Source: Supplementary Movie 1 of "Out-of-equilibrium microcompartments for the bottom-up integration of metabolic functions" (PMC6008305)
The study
The authors build cell-free, cell-like compartments from water-in-oil droplets. They combine an enzyme, glucose-6-phosphate dehydrogenase (G6PDH), which uses glucose-6-phosphate (G6P) to turn NAD+ into NADH, with inverted membrane vesicles (IMVs) from E. coli, which oxidise NADH to NAD+.

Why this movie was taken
It follows 300 pL droplets held still in a flat chamber. Four droplet populations, mixed together, differ in starting G6P. The matching figure lists 0.5, 1, 1.5 or 2 mM G6P, with 1 mM NADH, about 1200 IMVs per droplet and 1 U/mL G6PDH; a red dye (sulforhodamine B, 0 to 20 µM) marks each population. Blue is NADH fluorescence, apparently on a white background so that deeper blue means more NADH; the red code is not visible in the two frames checked. The IMVs are too small to see. The figure covers 23 h; the movie's own frame interval and scale are not given.

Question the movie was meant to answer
How does the NADH signal in individual droplets behave over time, and does it depend on how much substrate they started with?

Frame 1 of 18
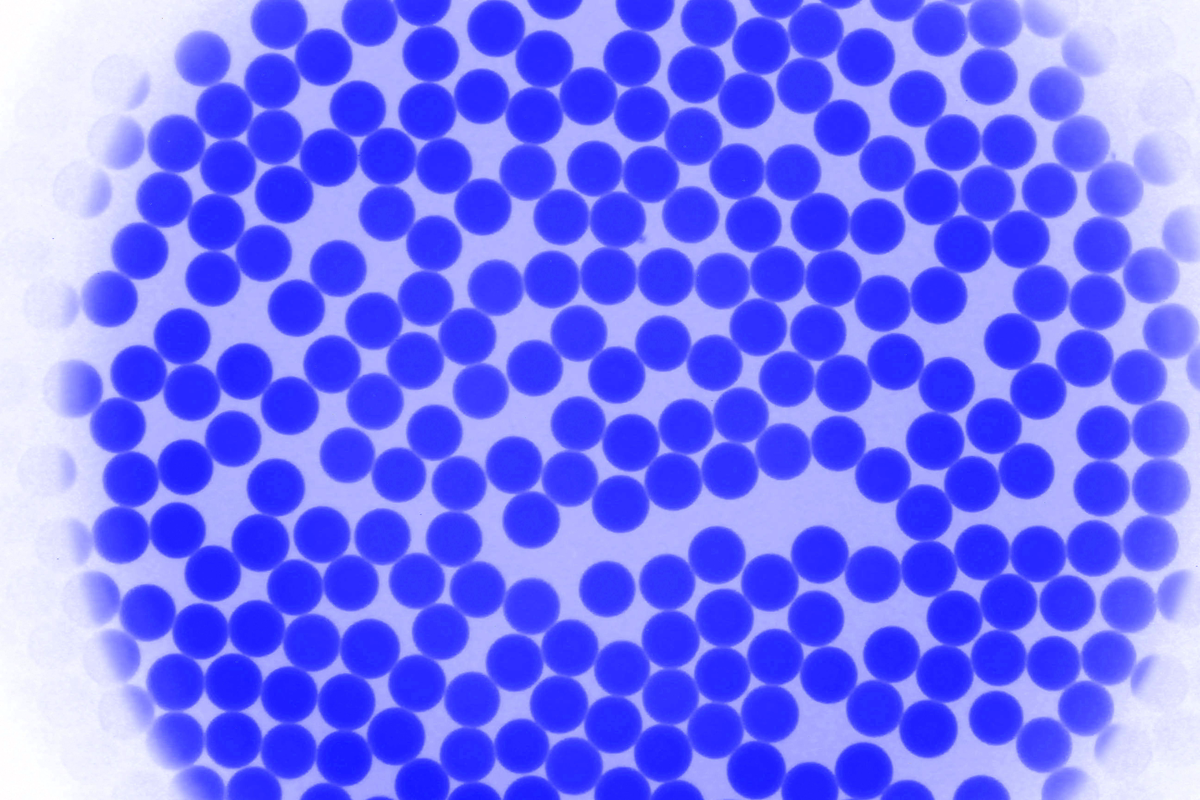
Each droplet is a sealed 300 pL reactor running a minimal redox metabolism. G6PDH strips electrons from G6P and passes them to NAD+, making NADH. The E. coli vesicles are inverted, so the NADH-oxidising face of their respiratory chain points into the droplet's solution; there it returns NADH to NAD+, with electrons normally ending on oxygen. The cofactor therefore cycles while G6P is spent irreversibly. As long as G6PDH can outpace the vesicles, NADH should stay high, held out of equilibrium by fuel; once G6P runs out, oxidation should go unopposed and NADH should fall. The experiment asks whether droplets given more G6P hold their NADH for longer, although all share one chamber.

At this point the cofactor pool appears largely reduced: every well-lit droplet fluoresces strongly and evenly, as expected from the 1 mM NADH loaded at the start. No droplet is visibly depleted, so the four populations cannot yet be told apart, and starting fuel is not yet readable from NADH. Slight differences between droplets could reflect loading, vesicle number or illumination; the pale droplets at the margins follow the illumination fall-off and are not evidence of lost NADH. One frame cannot show whether the cycle is already turning over.

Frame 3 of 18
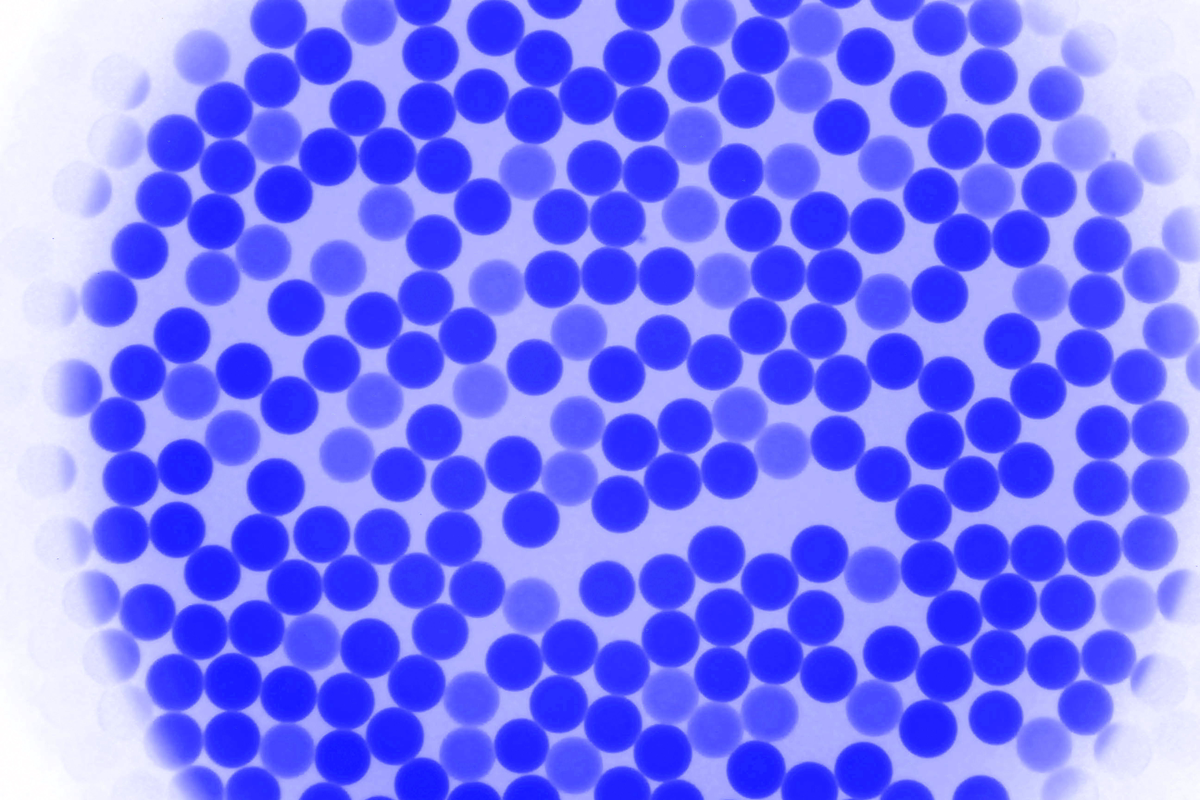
One set of droplets, roughly a fifth of those in view, has now lost its balance: vesicle oxidation is outrunning G6PDH, and NADH is falling. These droplets faded slightly at first and then further, each evenly across its volume, and have lost about a quarter of their signal above background, so most of their NADH probably remains. They are most likely the 0.5 mM G6P population running out of fuel, though without the dye code that is an inference; too little active G6PDH or an excess of vesicles could look similar in single droplets, but would less readily make so many fade together.

Fading droplets touch neighbours that stay bright, which argues against photobleaching or marked NADH exchange through the oil. If the bright droplets carry equally active vesicles, their steady signal probably hides ongoing turnover, with G6PDH replacing NADH as fast as it is oxidised. The three richer populations still cannot be told apart.

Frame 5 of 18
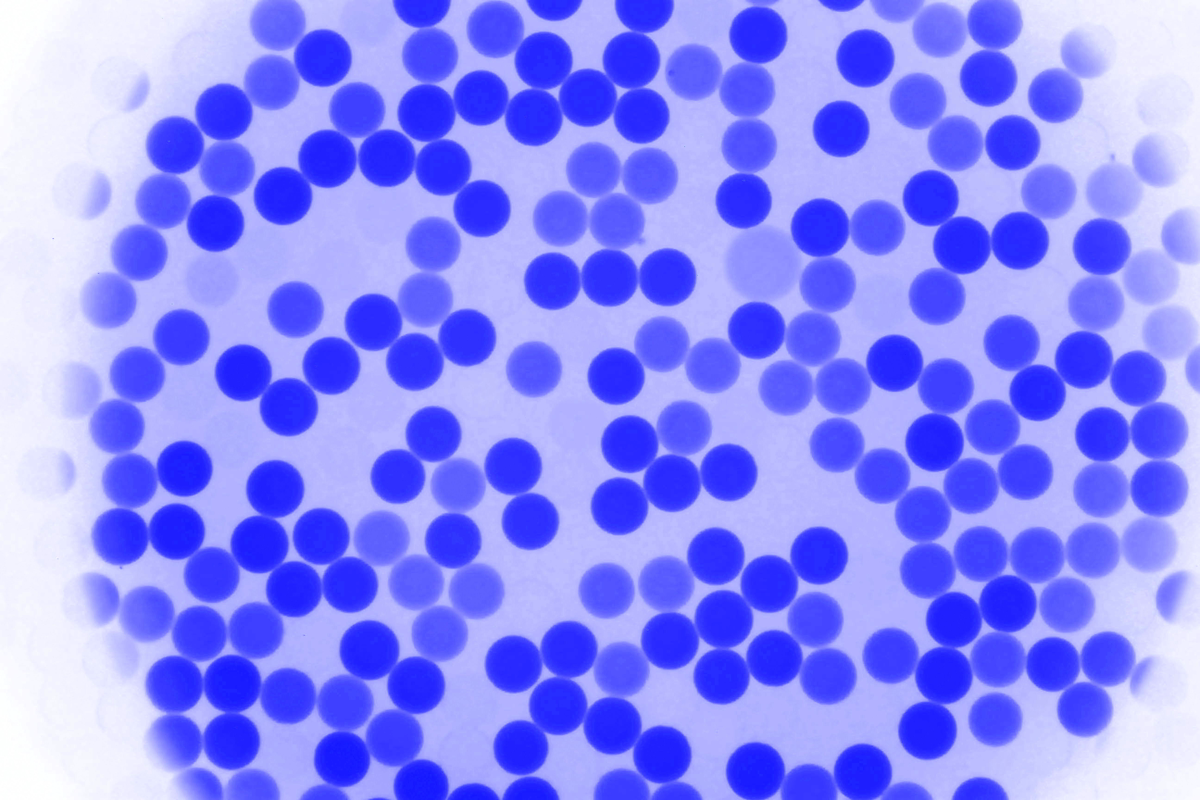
The reaction has now run down in two steps. In the first droplets to fade, the vesicles have oxidised most of the remaining NADH, leaving the signal close to that of the surrounding oil; the droplets persist as faint discs, so they lost reduced cofactor rather than disappeared. A second, larger set, not quite half of the droplets still clearly visible, dimmed slightly and then plainly, while others beside them stayed bright.

This staggered onset fits a fuel timer: with similar vesicle activity, extra G6P pays for more NADH regeneration and postpones net oxidation. The second set probably includes the 1 mM droplets, but its size and range of intensities leave room for unequal populations or part of the 1.5 mM group.

A fading droplet fused with a touching neighbour that was still full, making one oversized droplet with about twice the area and an intermediate signal. The merged droplet then faded faster than the second set but stayed brighter than the first. That is what pooling a nearly spent fuel supply with a fuller one should give, although the two doses are unknown.

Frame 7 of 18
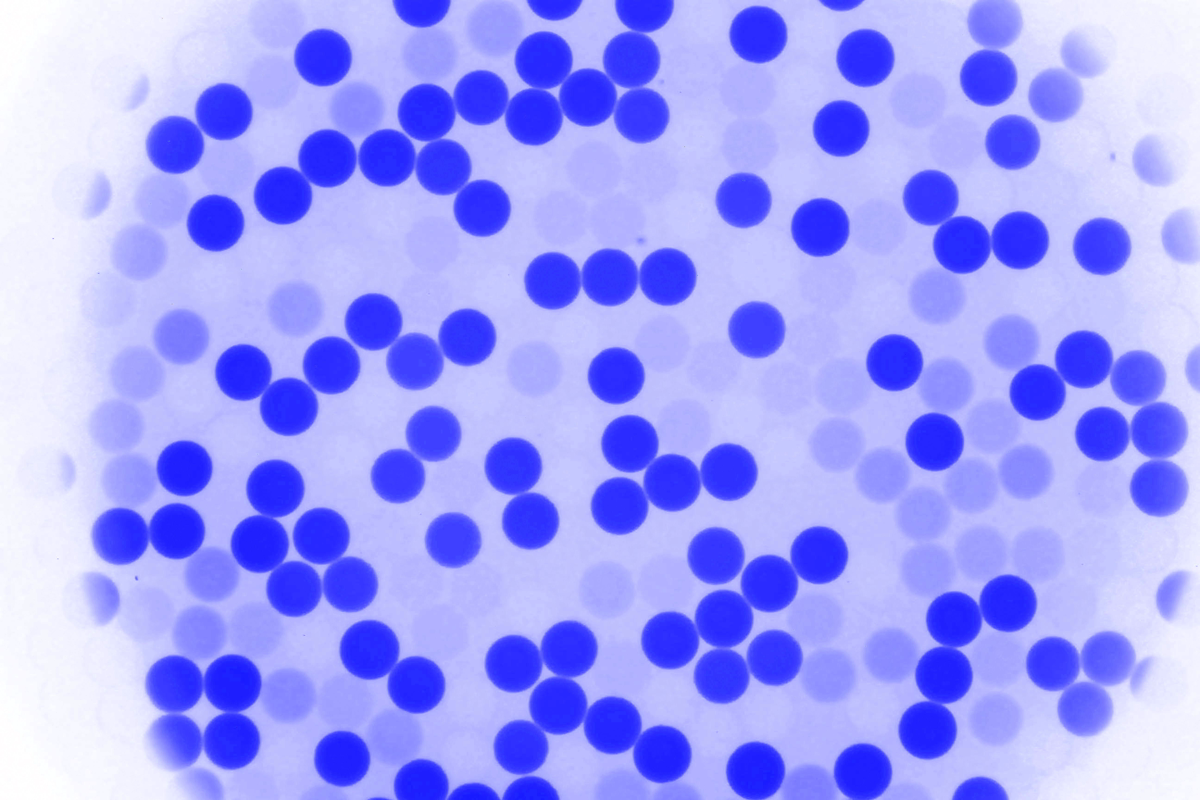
The second set of droplets has now largely run out of reducing power: with regeneration no longer keeping up, the vesicles have oxidised most of the NADH, and many droplets are barely brighter than the oil. The oil signal falls too, the opposite of what NADH leaking into it would produce. Signal dropped substantially in both steps, without an obvious early slowdown, which probably means the respiratory dehydrogenases stay near saturation until little NADH is left, although the intensities are uncalibrated.

The set did not empty in unison. Central members are nearly spent, while many toward the flanks keep more NADH, even where weaker illumination should make them look paler. Different fuel loads could explain this, but so could local oxygen supply or vesicle number.

Most of the remaining bright droplets hold steady, so G6PDH still matches oxidation there. A scattered minority has dimmed slightly, possibly the start of the next fuel-limited decline.

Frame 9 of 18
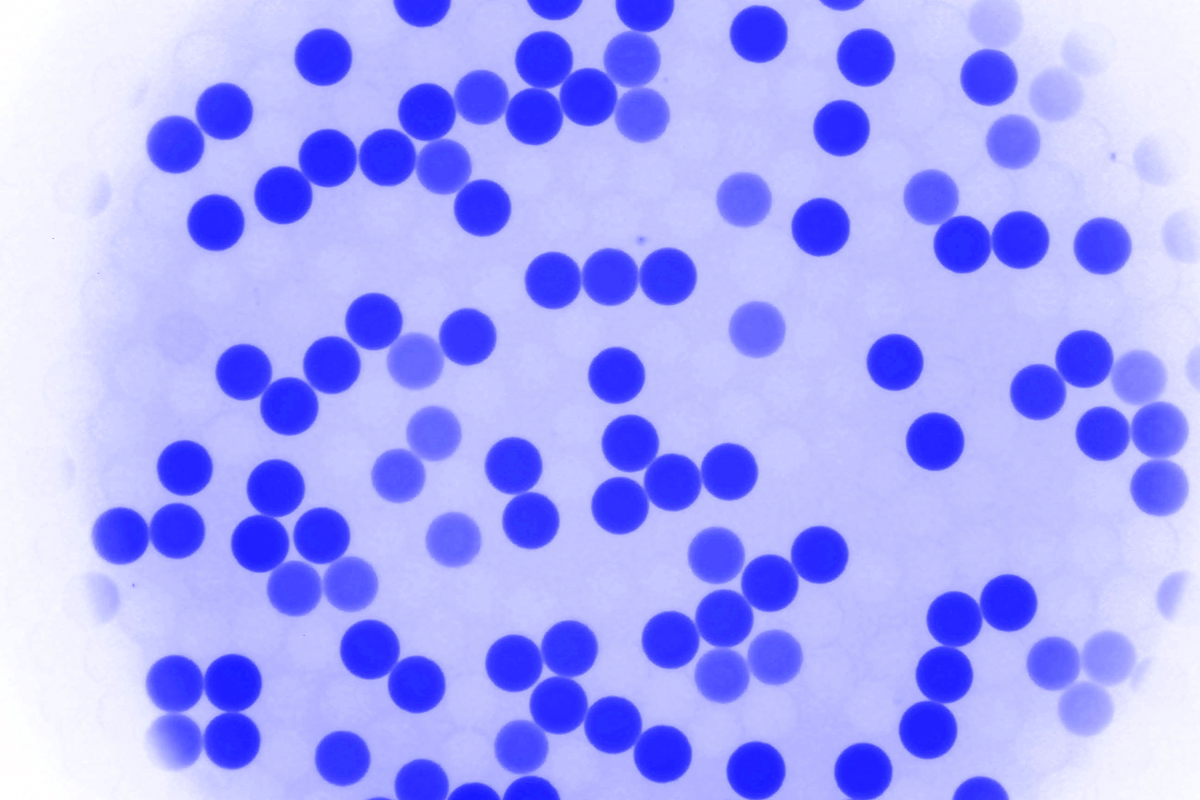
A third group of droplets has now gone into net NADH oxidation: the scattered minority that had dimmed slightly kept fading, making up roughly a quarter to a third of the droplets still distinct. These are most likely the 1.5 mM G6P droplets, with G6PDH running short of substrate while the vesicles keep oxidising NADH. The second set has meanwhile finished; its lagging members at the flanks have nearly all fallen to the oil signal, so their regeneration was delayed in failing rather than sustained.

Several spent droplets now look slightly paler than the oil. The oil has dimmed only a little while more than half of the droplets emptied, so its signal is probably mostly fixed background with some stray light from bright droplets, and a droplet at that level need hold no leftover NADH.

Unlike the second set, the third shows no clear central lead: its most faded members lie both in the centre and near the flanks. That argues against oxygen entering only from the chamber's edges as the limit, and makes a lasting effect of central illumination less likely. Most remaining droplets, presumably including the 2 mM ones, hold high NADH even when touching fading neighbours, which supports each droplet running its own fuel clock.

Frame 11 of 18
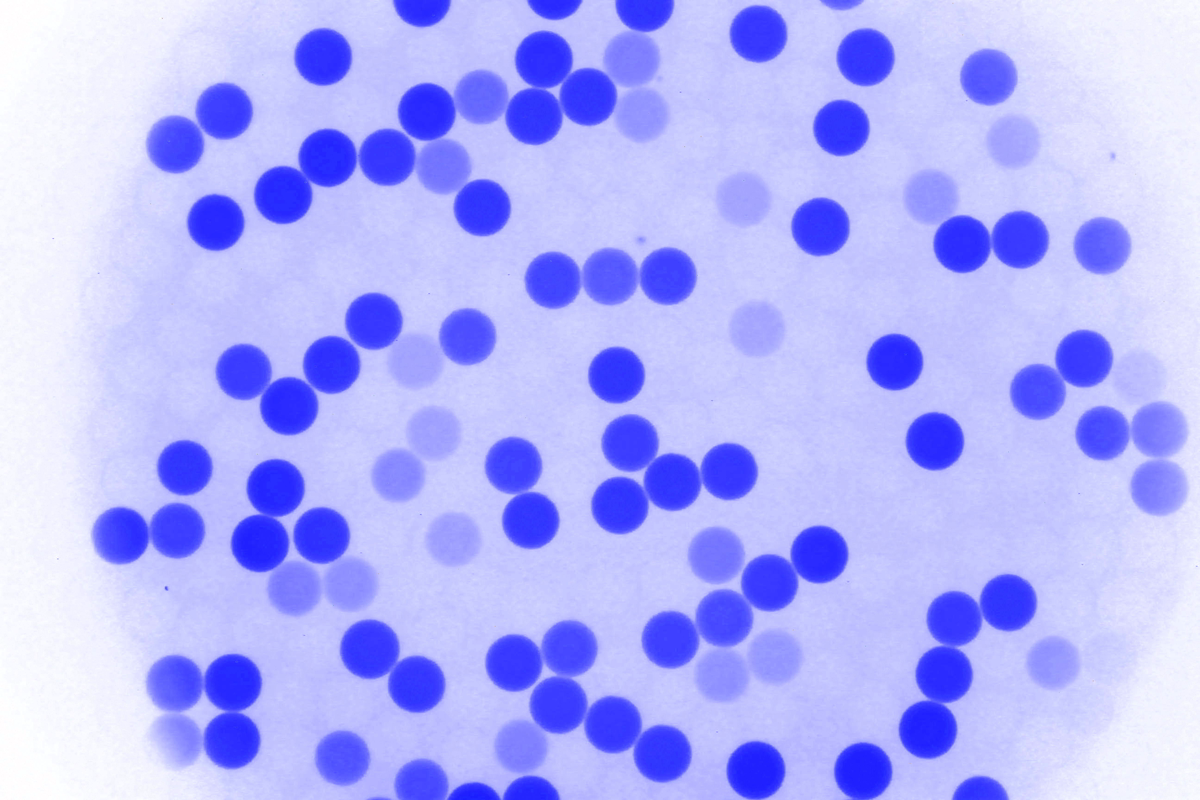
The vesicles keep oxidising NADH faster than G6PDH can restore it in the third group: all of its droplets have faded further, and they now keep between about a quarter and two thirds of their starting signal. This spread suggests that vesicle dose, active enzyme or loading shifts the timing even among droplets given similar fuel.

Regeneration is also starting to fail in a minority that was bright before. These droplets dim progressively, including the middle of a row of three touching droplets, whose two neighbours dim less. They could be late 1.5 mM droplets or the first 2 mM ones; the boundary between steps has blurred, and only the dye code could settle it.

The third group's most faded members still lie both in the centre and along one flank, so the central lead of the second set was not a general rule. Local oxygen supply may still contribute, but dim edge lighting makes flank droplets look more depleted than they are. Most remaining droplets stay strongly fluorescent, so G6PDH there still has enough G6P to hold NADH high.

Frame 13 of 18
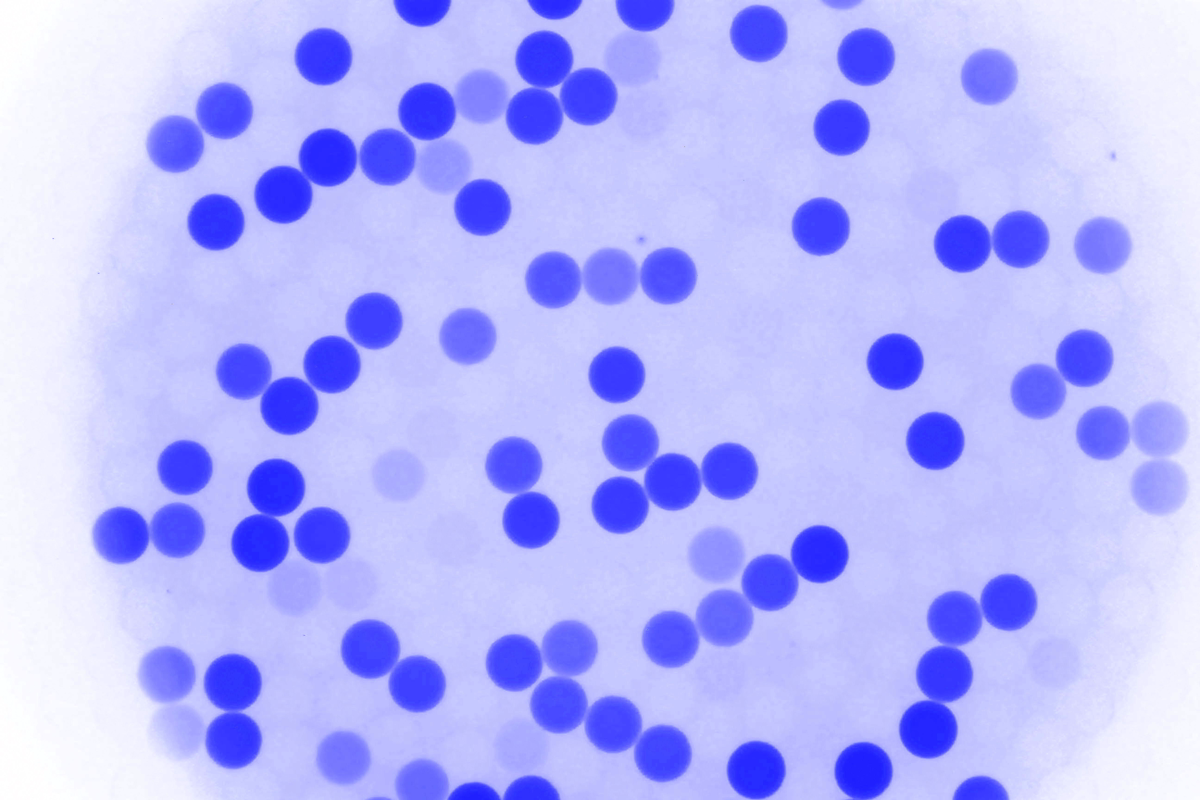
The vesicles have now oxidised nearly all the NADH left in the third group. Many of its droplets match the oil or are only faint discs, and a few laggards keep a weak signal.

Net oxidation is also spreading through the remaining droplets, presumably mostly the 2 mM ones, as G6P becomes too scarce for G6PDH to keep pace. The minority that was already dim fades further in both steps, and many formerly bright droplets now dim slightly, including both outer members of the row of three. Others, in the centre and nearer the flanks, still hold high NADH.

This onset is graded rather than a clean step, so starting fuel probably sets the broad order while vesicle dose and active enzyme spread the timing. The leading droplets of this wave also seem to lose signal more slowly than the second set did. Residual regeneration, ageing vesicles or limited oxygen could each explain that, and NADH alone cannot separate them.

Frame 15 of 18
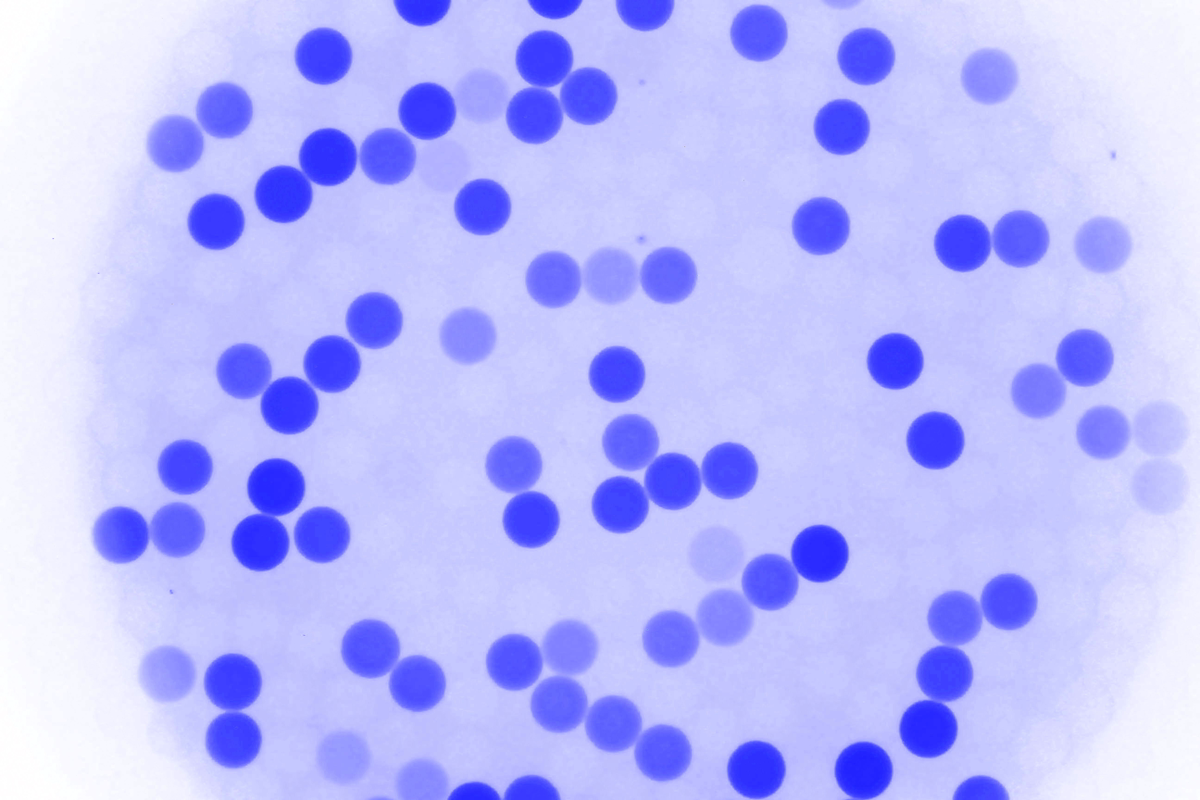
The last fuelled droplets are sliding into net NADH oxidation one by one. Many, presumably 2 mM, dim a little in both steps. The middle of the row of three keeps its lead, with both partners following, while a minority in the centre and near the flanks barely changes, so G6PDH still keeps pace there. The third group's last laggards have mostly merged with the oil signal.

The decline stays shallower than in the second set, even though many spent droplets should no longer be drawing oxygen. That weakens oxygen shortage as the explanation and makes ageing vesicles or residual regeneration somewhat more likely, although oxygen is not measured here.

The wide spread also fits a simple timer: the plateau lasts roughly as long as G6P divided by the vesicles' oxidation rate. The same percentage variation in vesicle dose would therefore scatter rich droplets over more time than poor ones. Overlap with late 1.5 mM droplets could add to it.

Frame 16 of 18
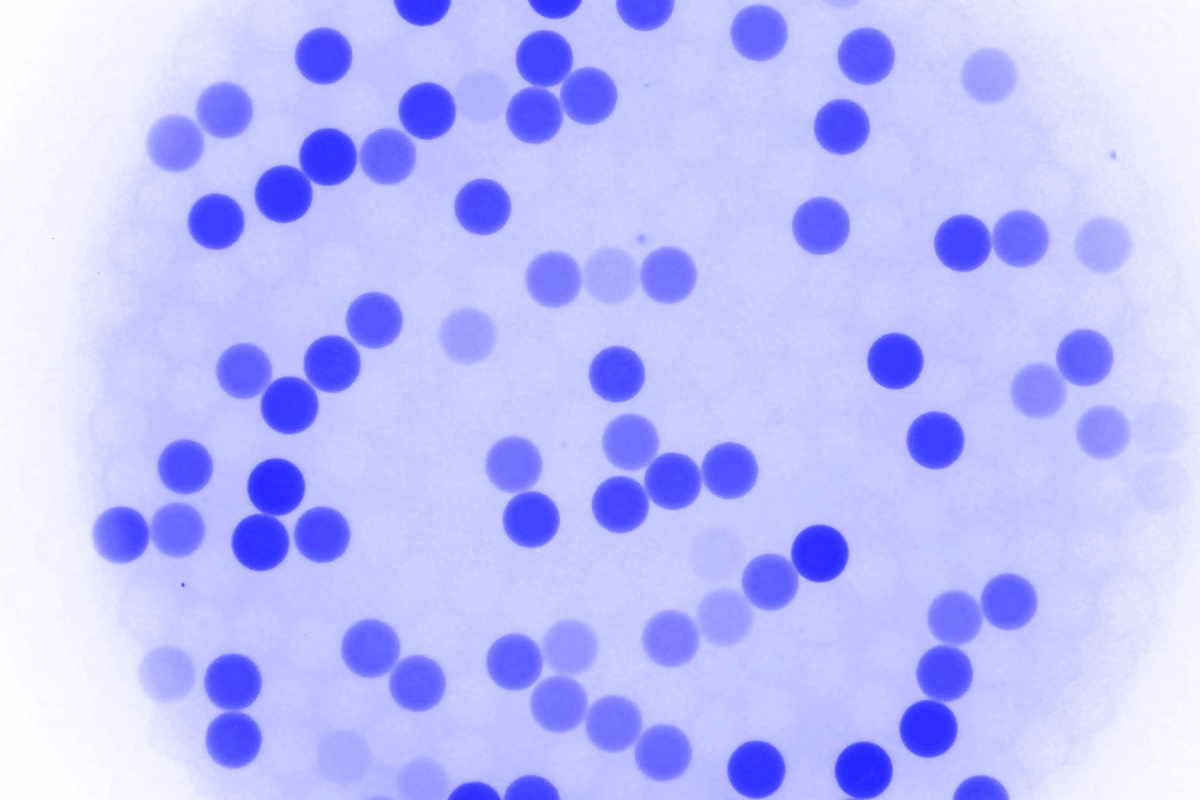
The slide into net NADH oxidation continues, and its pace differs with how far each droplet has already gone. The middle of the row of three and several other half-spent droplets lose more signal than its two partners, while the brightest droplets barely change. The faintest finish: one between bright neighbours merges with the oil signal, and a pair at one flank almost does.

Slow early loss followed by faster loss would fit gradual fuel failure. As G6P becomes scarce, G6PDH slows, but the NAD+ accumulating from oxidation probably pushes it partly the other way, softening the first decline until fuel is nearly gone. Two other readings remain open: droplets with more active vesicles would both be further along and lose NADH faster, and the brightest droplets seem to approach the top of the recorded range, which would hide small early losses. The pace therefore does not separate residual regeneration from ageing vesicles. The vesicles clearly still work this late, since they can empty droplets, and no droplet regains NADH. The brightest droplets probably still have usable G6P or weaker vesicle activity.

